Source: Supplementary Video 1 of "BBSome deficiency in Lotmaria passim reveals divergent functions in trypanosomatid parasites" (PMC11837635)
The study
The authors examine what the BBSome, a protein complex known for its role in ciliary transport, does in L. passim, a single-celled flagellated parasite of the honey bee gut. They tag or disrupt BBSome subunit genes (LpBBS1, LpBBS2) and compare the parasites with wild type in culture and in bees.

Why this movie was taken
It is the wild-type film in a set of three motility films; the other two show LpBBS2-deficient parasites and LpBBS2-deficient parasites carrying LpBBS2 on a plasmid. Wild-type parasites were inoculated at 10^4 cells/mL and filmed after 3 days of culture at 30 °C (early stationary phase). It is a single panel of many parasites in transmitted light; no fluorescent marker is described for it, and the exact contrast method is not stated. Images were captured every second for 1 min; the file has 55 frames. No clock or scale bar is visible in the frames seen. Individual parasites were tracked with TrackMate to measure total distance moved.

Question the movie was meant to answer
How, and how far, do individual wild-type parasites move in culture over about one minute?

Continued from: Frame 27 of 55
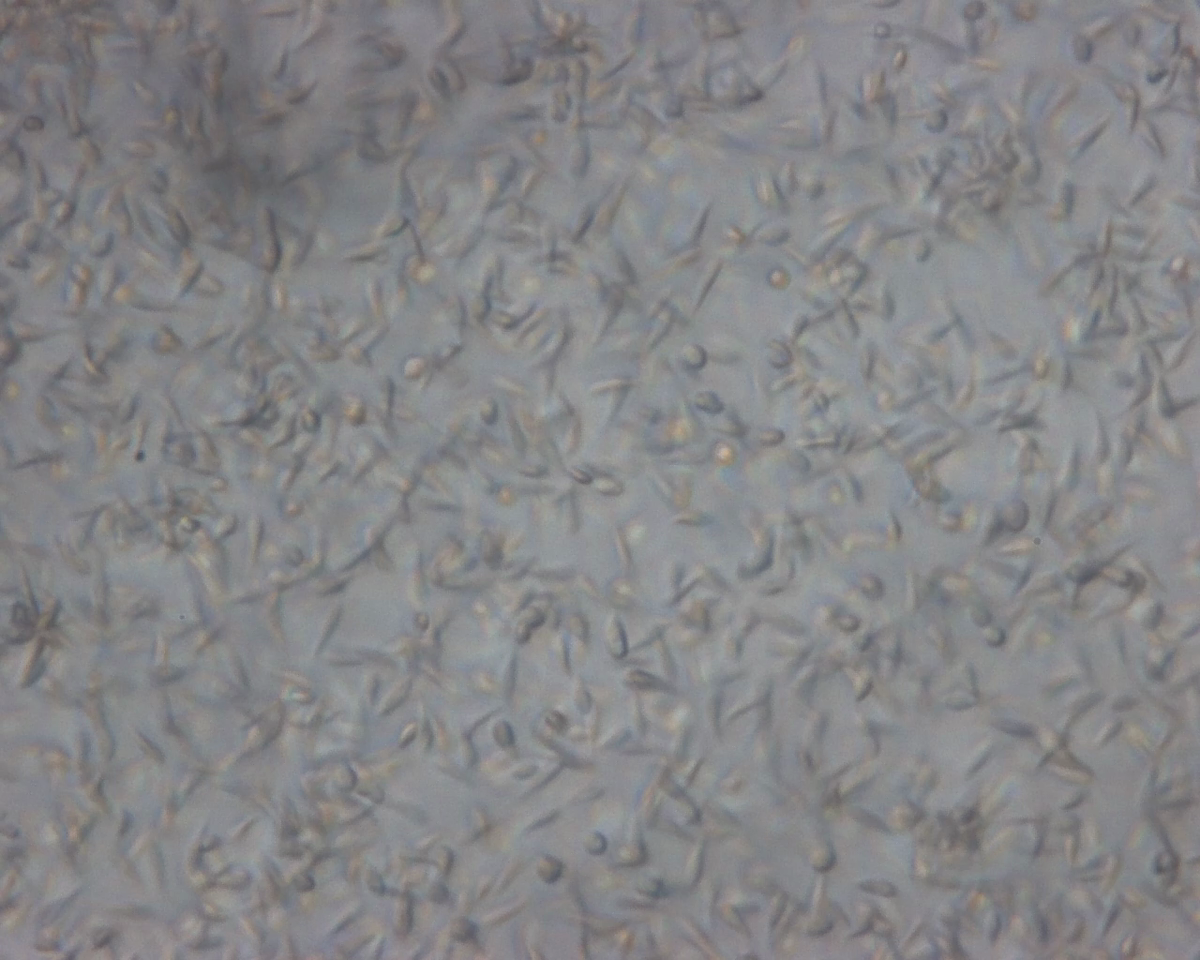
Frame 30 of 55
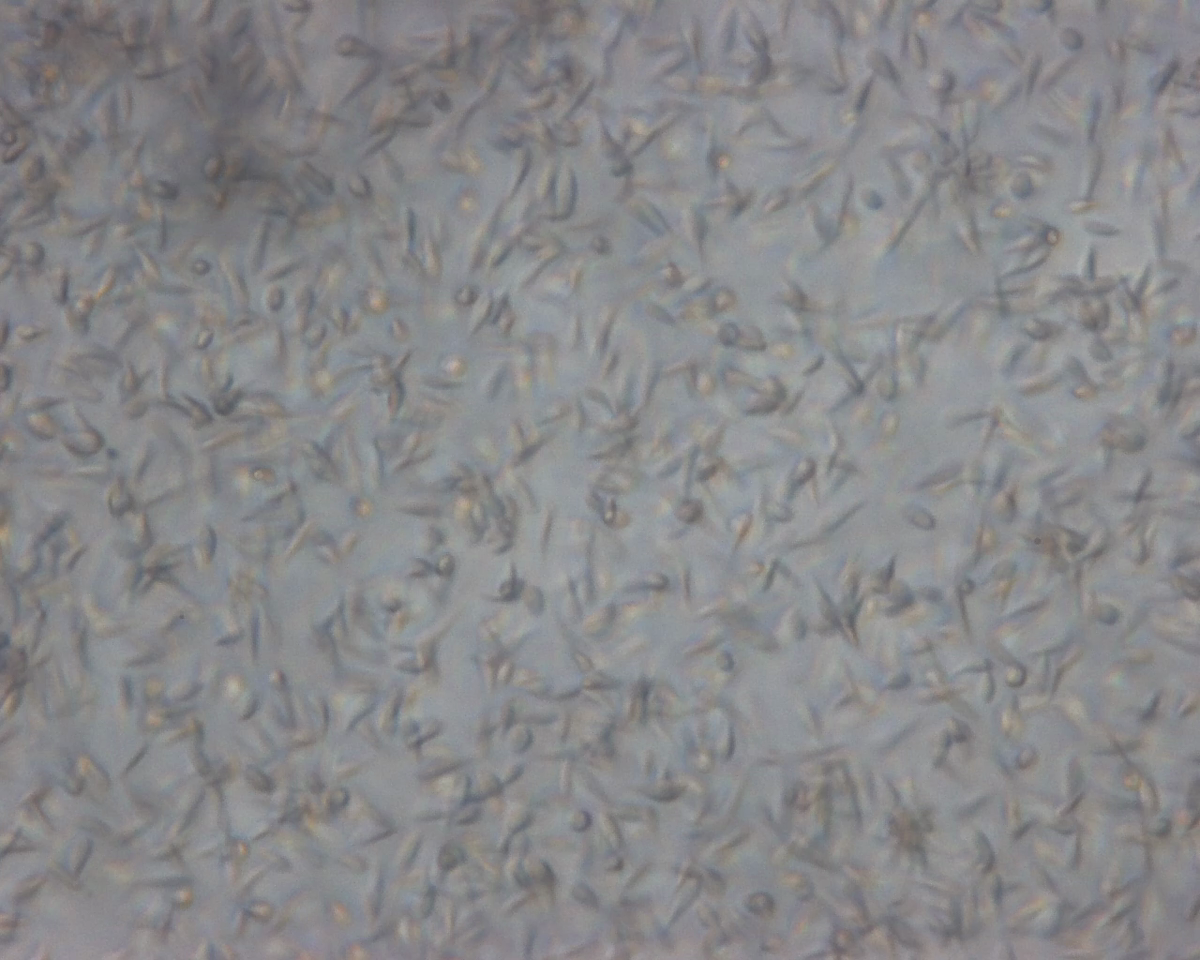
Two groups now look more convincingly like rosettes. At upper right and lower right, slender parasites radiate from a common core in the current frame, as expected if they are held together at one end. Probably the groups turned or came into better focus, since no cell is seen joining. Members still make little headway: the upper-right group stays within about a cell length over three seconds, while the lower-right one shifts sideways by about a cell length, mostly in the last second. An imbalance among its flagella, or stirred fluid, could cause that step.

The splayed cells near the right edge cannot be followed beyond one second, so my suggestion of another rosette is weakened; they may simply have crossed.

The small dark body at left moves less than a cell length in total, while free slender cells still cannot be matched between seconds. That contrast supports flagellar propulsion, rather than passive drift, as the main source of their displacement.

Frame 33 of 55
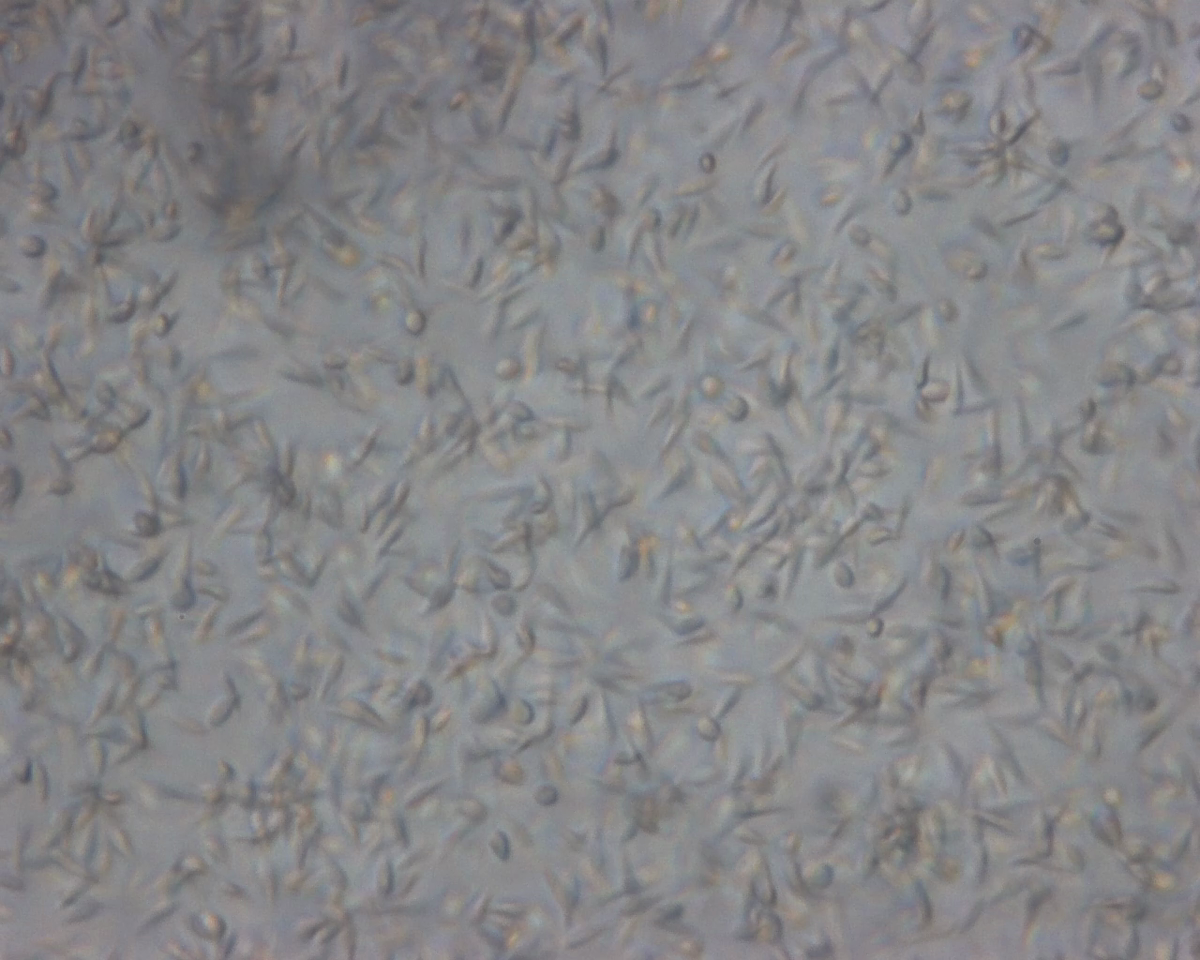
The attached parasites are still making little headway, but one group's surroundings suggest that local fluid movement helps shift it. Over about three seconds, the upper-right rosette moves roughly a cell length toward the right edge, and a rounded cell beside it ends up displaced by a similar amount. The rounded cell, however, moves mostly in the first second and the rosette mostly in the last, so they may be loosely tethered, separately pushed, or carried by swirls from passing swimmers. The lower-right rosette hardly shifts overall, which argues against one current across the field.

Left of centre, a clump probably persists throughout and briefly shows slender cells radiating from its core, as a turning rosette might. Slender cells also crowd just right of centre in the current frame; without that pattern a second earlier, chance crossing is as likely as aggregation. Free swimmers still cannot be matched between seconds, so their propulsion shows no obvious decline.

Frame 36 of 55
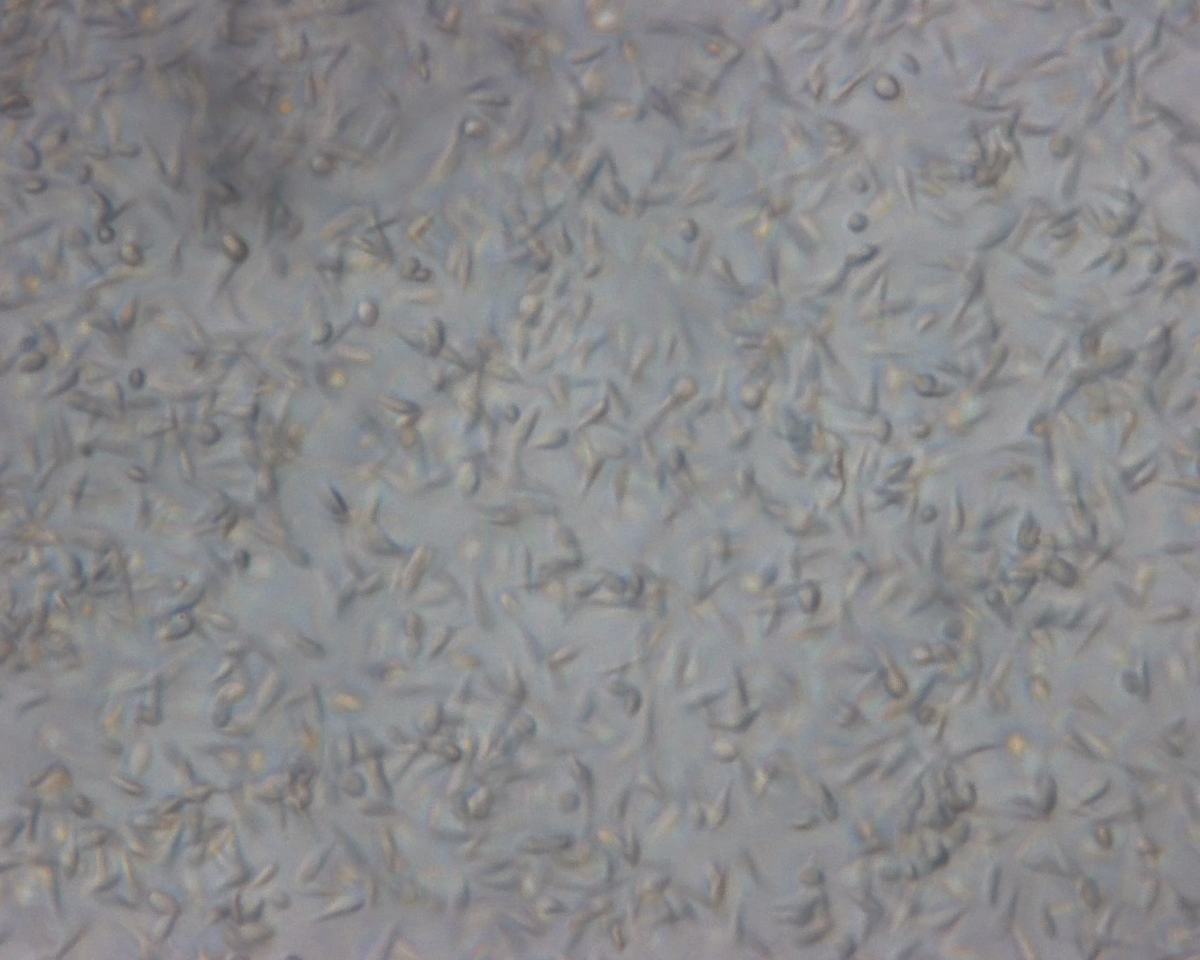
The attached groups keep moving in different directions, so the forces on them are probably local rather than one current. Between the first and second seconds of this interval, the lower-right rosette steps roughly a cell length toward the top while the upper-right one dips the opposite way, then returns. The rounded cell beside the upper-right rosette seems to dip and return with it, but the gap between them changes, so shared swirling fluid or a loose tether fits better than rigid attachment.

The lower-right group shows radiating slender cells before becoming a tangle of curved and rounded outlines, probably by turning in focus. Left of centre, a clump again briefly resembles a rosette, and another lower left stays nearly in place, adding to the slow population.

The crowd right of centre disperses within a second, favouring chance crossing over aggregation. Free cells still cannot be matched between seconds, so their rapid swimming shows no obvious decline.

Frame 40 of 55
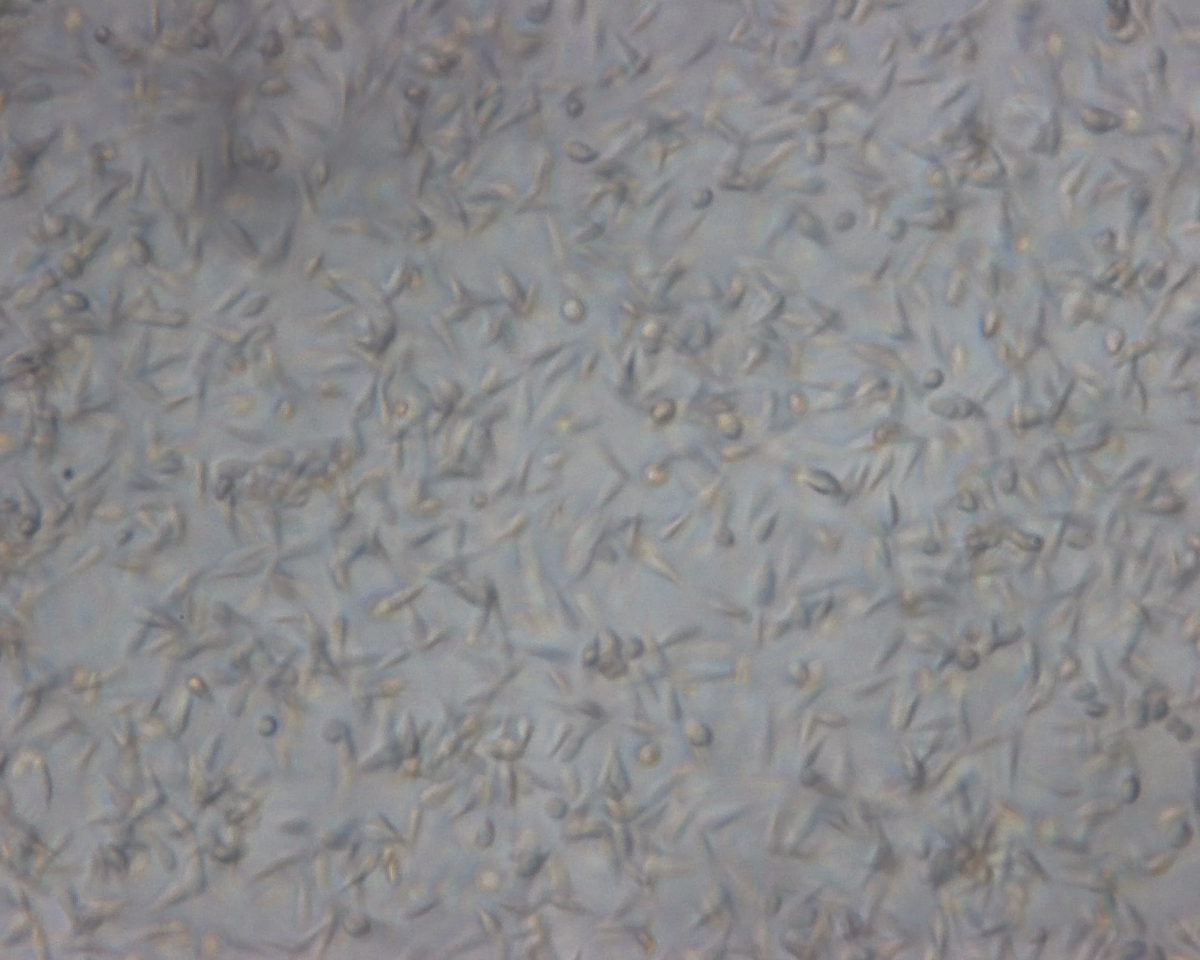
Attachment still restrains the two clearest groups while free parasites swim on. Over about four seconds, the upper-right rosette wanders out and back, ending within roughly a cell length of its start. The lower-right one shifts about a cell length toward the right edge by the second second, then partly returns. From its tangle of outlines, it again shows slender cells radiating from a core, supporting the idea that it turned rather than broke apart. Such reversals fit unbalanced flagellar pulls plus local stirring, not directed swimming.

Left of centre, the lingering clump looks more like an elongated row at the end, perhaps a loose aggregate rather than a single rosette. A tight cluster of rounded cells near the centre has no secure earlier match, so it is no evidence of new assembly.

The small dark body at left moves up to about a cell length per second but reverses, so fluid stirring contributes to measured path lengths. Free cells still outrun the sampling, with no obvious slowing.

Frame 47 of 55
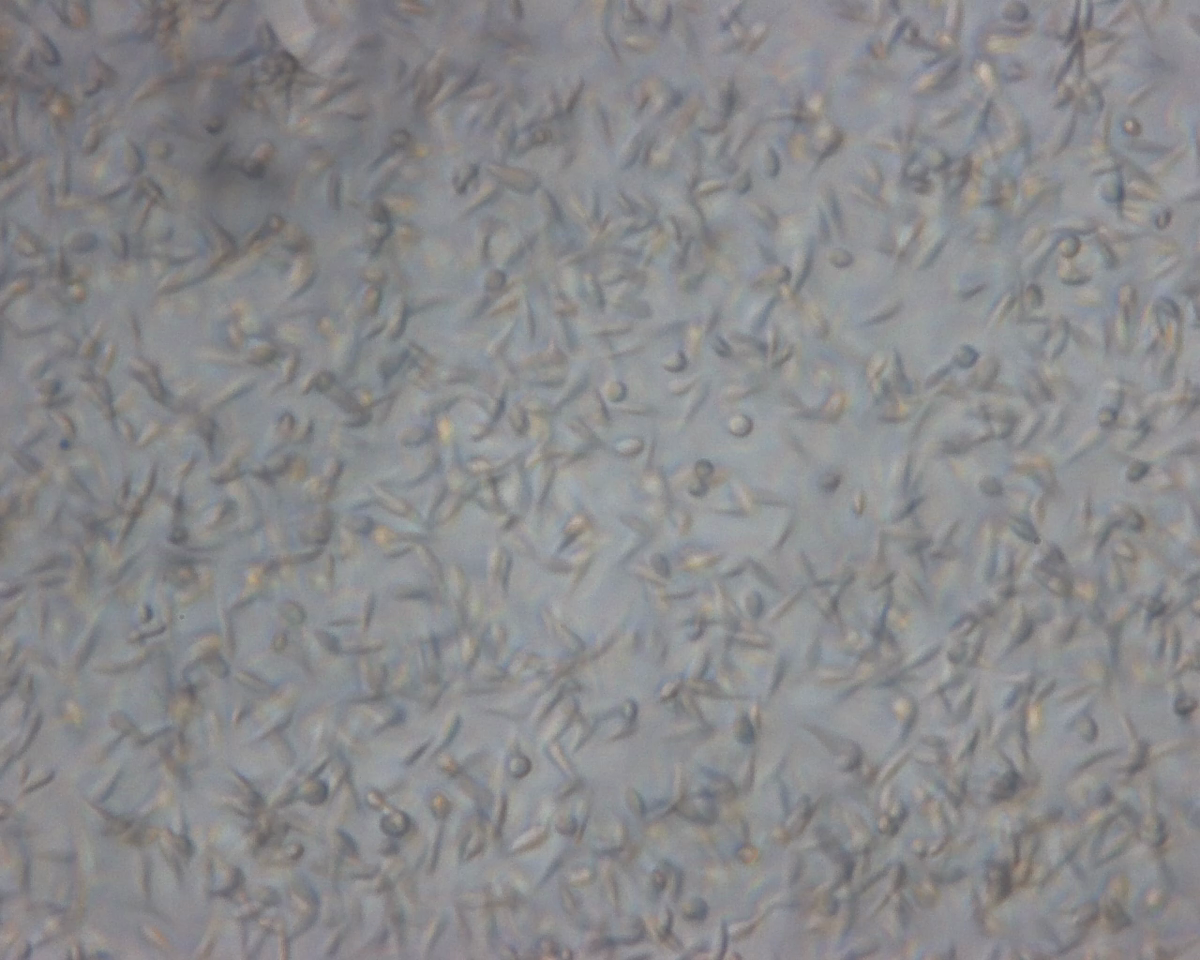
Attachment still holds some parasites back, but the groupings are changeable. Over about seven seconds, the row-like aggregate left of centre looks more compact at two seconds, appears as a row again at four, then loses its outline and is scarcely recognisable at the end. It probably turned and sank out of focus, though loosely held members may also have separated.

At lower left, a clump stays within roughly a cell length or slightly more, and in the last two seconds slender cells radiate from its core, making a rosette more likely there. The lower-right group cannot be followed securely after two seconds: two dense clumps then lie there, and a split cannot be told from a second group coming into focus. The upper-right group also becomes too indistinct. The tight cluster of rounded cells near the centre is gone within a second, favouring chance proximity.

A rounded cell beside the lower-left clump, by contrast, can be followed every second, moving about its own width at a time and ending only one to two slender-cell lengths from its start. The small dark body at left also ends less than a cell length from its start. Free slender cells still cannot be matched between seconds, so rounded cells may lack effective flagellar propulsion, while slender ones show no obvious slowing.

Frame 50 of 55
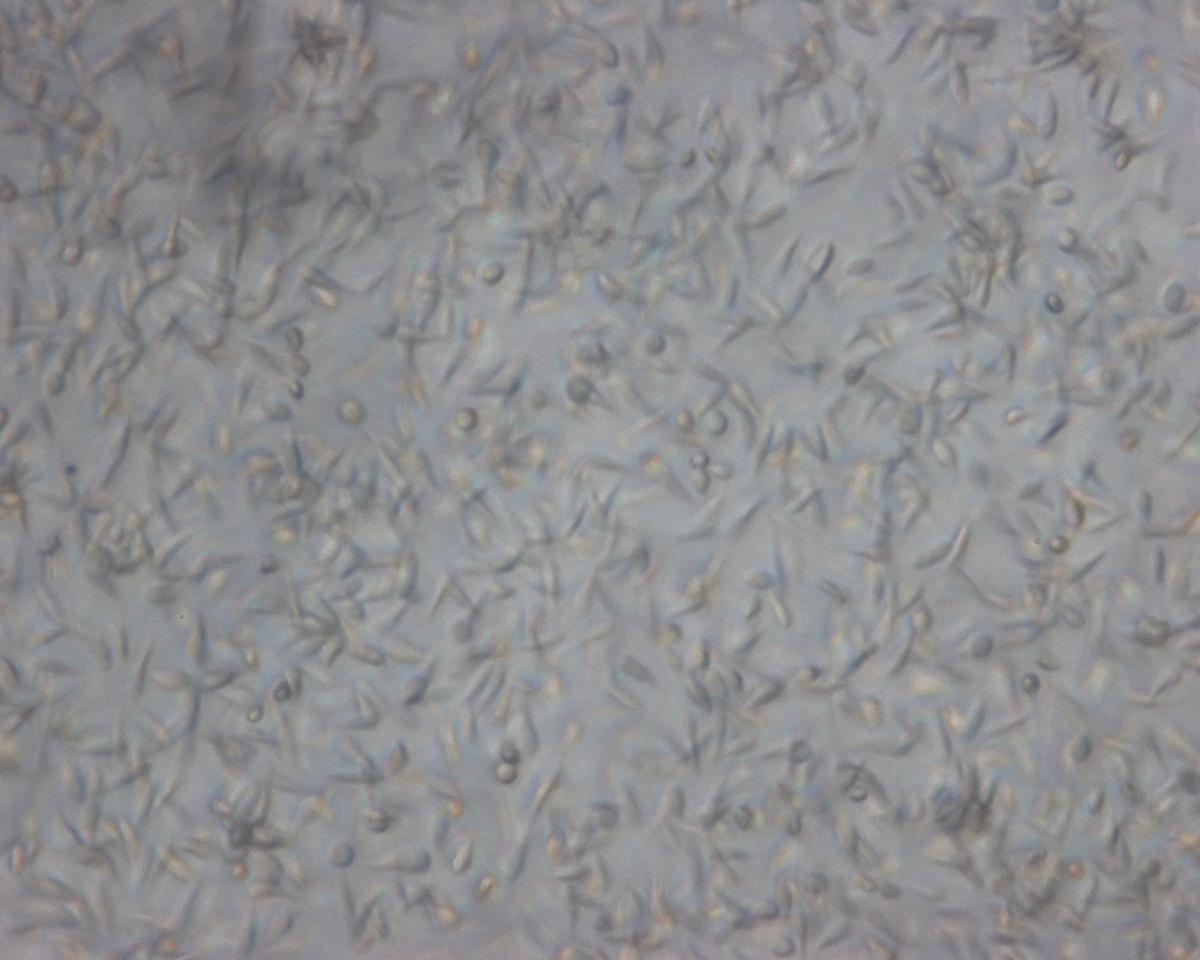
Attachment still keeps several groups of parasites nearly in place. Over about three seconds, the lower-left group stays within roughly a cell length and again shows slender cells radiating from a dark core, strengthening the rosette reading. The lower-right group is blurred at first, then shows splayed cells for the last two seconds, so it probably turned into focus. At upper left, another clump creeps about a cell length sideways. Near the top right edge, slender cells now radiate from a core; this may be the rosette I lost earlier, but a dense, blurred clump further into the field is as good a candidate.

Just right of centre, small rounded cells occupy nearly the same spot each second, though one, two or three are visible at different times; no division is seen. Above them a larger rounded cell, and beside the lower-left group another, each move about one of their own widths or slightly more per second. Several rounded cells therefore travel slowly enough to be tracked, as weakly motile or passive cells would.

The small dark body at left again moves less than a cell length, while free slender cells still cannot be matched between seconds, so flagellar swimming shows no obvious decline.

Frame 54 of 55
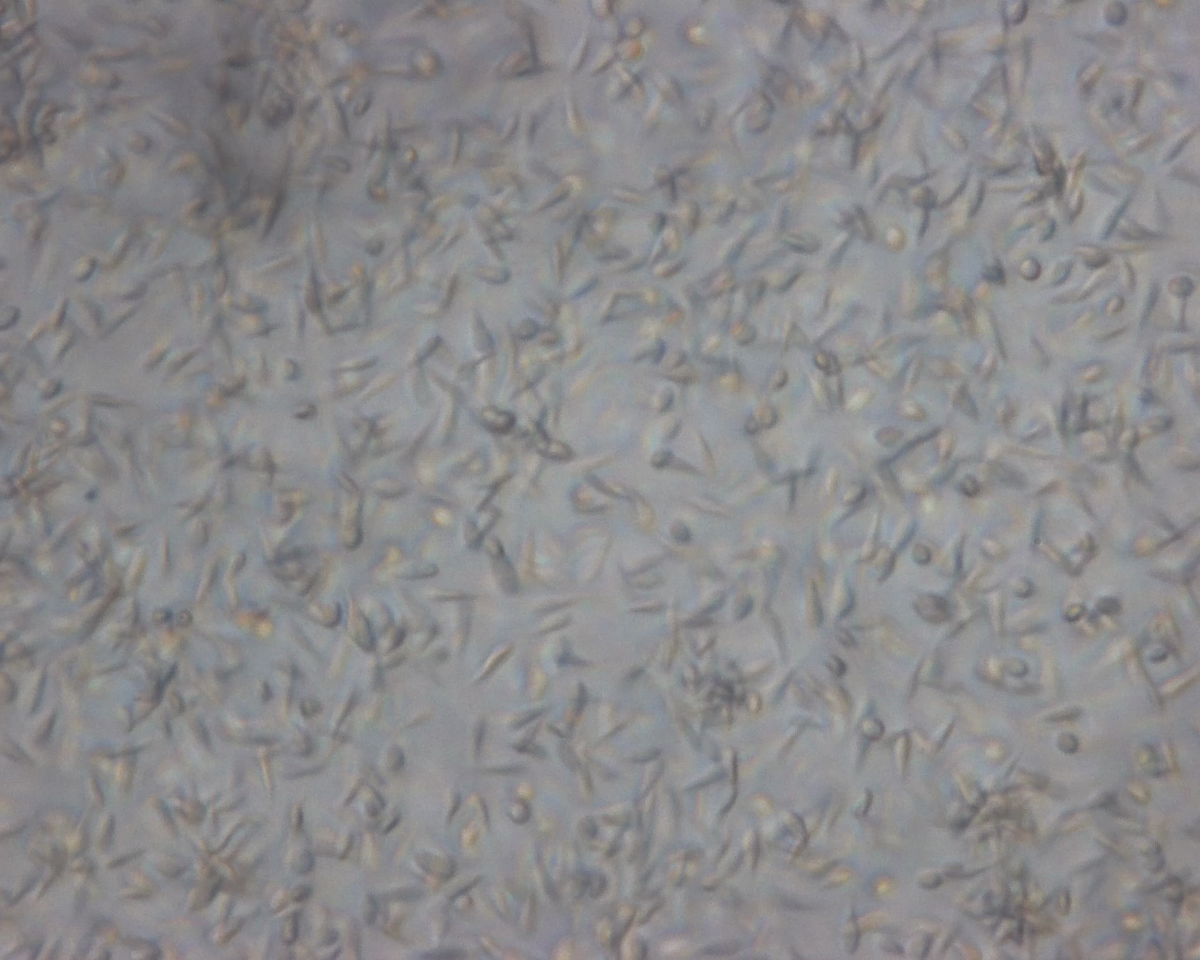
Attached parasites can sometimes turn flagellar force into steady travel. Over about four seconds the top-right rosette moves roughly three to four cell lengths into the field, in same-direction steps that shrink at the end: one side's flagella may be outpulling the rest, or local fluid may be carrying it. The upper-left and lower-right groups stay within about a cell length, arguing against a shared current. Just below the lower-right group a second clump also stays nearby, and at the end slender cells radiate from it.

Below and right of centre, slender cells radiate from a core for the last two to three seconds, and the core looks denser at the end. It probably turned or drifted into focus, since no joining is visible. Of the small rounded cells right of centre, probably one remains for the next two seconds, shifting about its own width or more each time. The larger rounded cell above it and the one beside the lower-left group are still followed throughout, so rounded cells remain a slow minority.

Free cells still outrun one-second sampling, so wild-type swimming shows no obvious decline over the minute. Tracking probably follows slower cells more reliably, and swapped identities could distort measured distances for the fast ones.

